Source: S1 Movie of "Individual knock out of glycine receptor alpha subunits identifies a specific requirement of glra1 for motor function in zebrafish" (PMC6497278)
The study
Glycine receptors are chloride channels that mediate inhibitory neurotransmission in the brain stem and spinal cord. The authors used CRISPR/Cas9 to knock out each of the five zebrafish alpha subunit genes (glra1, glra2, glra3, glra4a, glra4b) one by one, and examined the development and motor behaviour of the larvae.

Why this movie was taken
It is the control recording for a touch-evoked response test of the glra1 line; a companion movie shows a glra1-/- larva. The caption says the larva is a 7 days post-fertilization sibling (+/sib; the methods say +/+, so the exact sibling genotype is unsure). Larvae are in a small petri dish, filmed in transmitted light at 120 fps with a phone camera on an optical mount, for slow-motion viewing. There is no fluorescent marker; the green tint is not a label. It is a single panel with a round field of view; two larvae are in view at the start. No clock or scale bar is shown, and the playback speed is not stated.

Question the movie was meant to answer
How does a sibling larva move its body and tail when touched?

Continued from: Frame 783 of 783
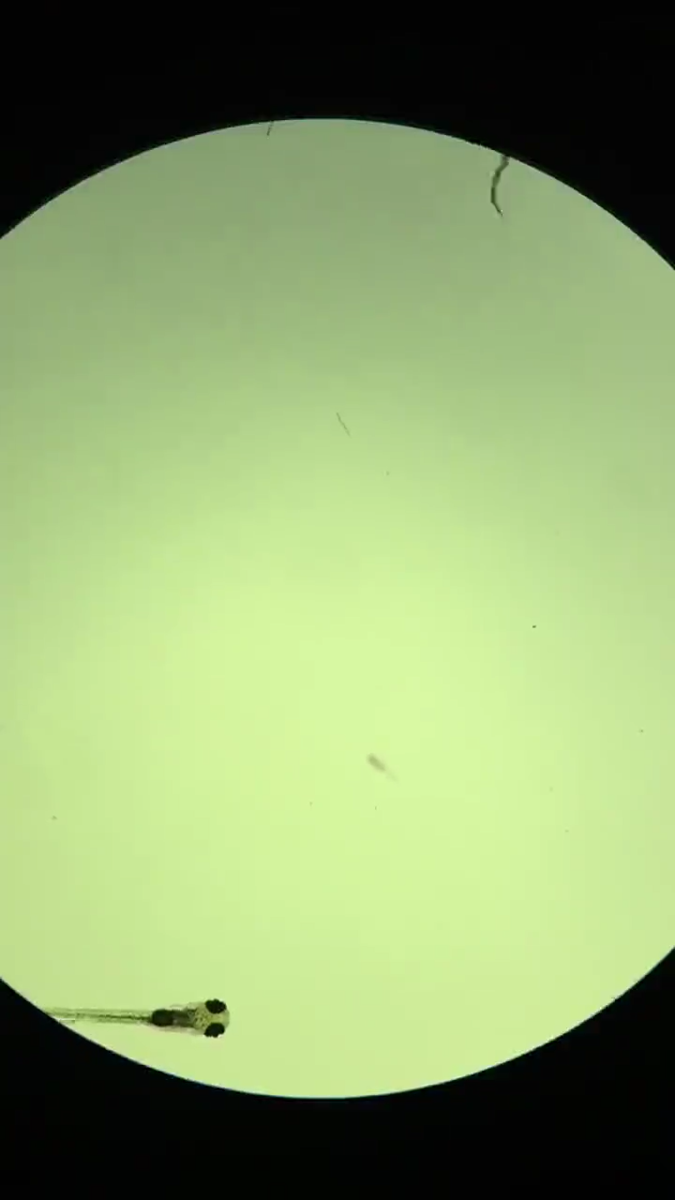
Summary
A zebrafish larva swims by contracting one flank while glycine from commissural neurons silences motor neurons on the other side. Skin sensory neurons trigger this through hindbrain and spinal circuits (known from other work). Fresh images appear only every second frame. If the camera took 120 images per second, the movie covers about 3.3 s of real time; if each frame is 1/120 s, 6.5 s.

Both siblings began at rest, their tails swaying together, probably with the water. The probe swept over the head of the larva near the edge before frame 99. That larva folded and was straight again by frame 181, but the probe probably bent it. The probe overlapped the central larva's tail from about frame 415 without a response and was dragging it slightly by frame 501. Between frames 507 and 511 this larva made a deep leftward C-bend, then alternating strokes. It moved about two body lengths by frame 531, with strokes slowing and weakening, and had almost stopped by frame 565. A slow swim bout followed at frames 695–725, a vigorous burst at 763–767, and a new bend at 783.

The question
Touched on the tail, the sibling bends its whole body into a C with the left flank inside, turning its head by about 85°, flips into a right-sided counterbend, then beats left and right while swimming away. The bends shrink, the strokes take about twice as long, and the body straightens by frame 537. The body's midline keeps about its resting length throughout, which fits inhibition holding back the opposite flank. In the companion mutant recording, the touched larva's end-to-end length falls well below its resting length, at times to about 60–80%, with parts of its trunk nearly straight, though rolling and bending add to this.

The movie answers the question clearly for the form of the movement, but only partly for its timing. Each image shows the opposite bend to the last, so 30–60 beats per second is an estimate and strokes may be missed. One larva gave one clear response. Glycine signalling is not visible, and one mutant recording cannot establish glra1's role.

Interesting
1. The central larva tolerated probe overlap for over 80 frames before escaping. At first its tail kept moving in step with its untouched neighbour's; only shortly before the escape did it move with the probe. The probe may have cleared the skin until then, or slow skin deformation may stay below threshold. Confidence is moderate. Calibrated filaments, a side-view camera and calcium imaging of sensory and Mauthner neurons would test this.

2. The larva near the edge showed no clear escape although the probe met its head and the body folded. It may have had a higher threshold, been in a less responsive state, or been moved only mechanically. Confidence is low. Repeated head and tail touches of known force, with muscle recordings and genotyping, would separate these.

3. The escaped larva later swam again without visible touch while its neighbour stayed still: first a slow bout with pectoral-fin strokes, then a burst as fast as the escape, with another bend at the end. Touch may raise arousal, but spontaneous swimming or contact outside the view could explain it. Confidence is low. Bout rates before and after touch, compared with untouched siblings in a wider view, would test it.

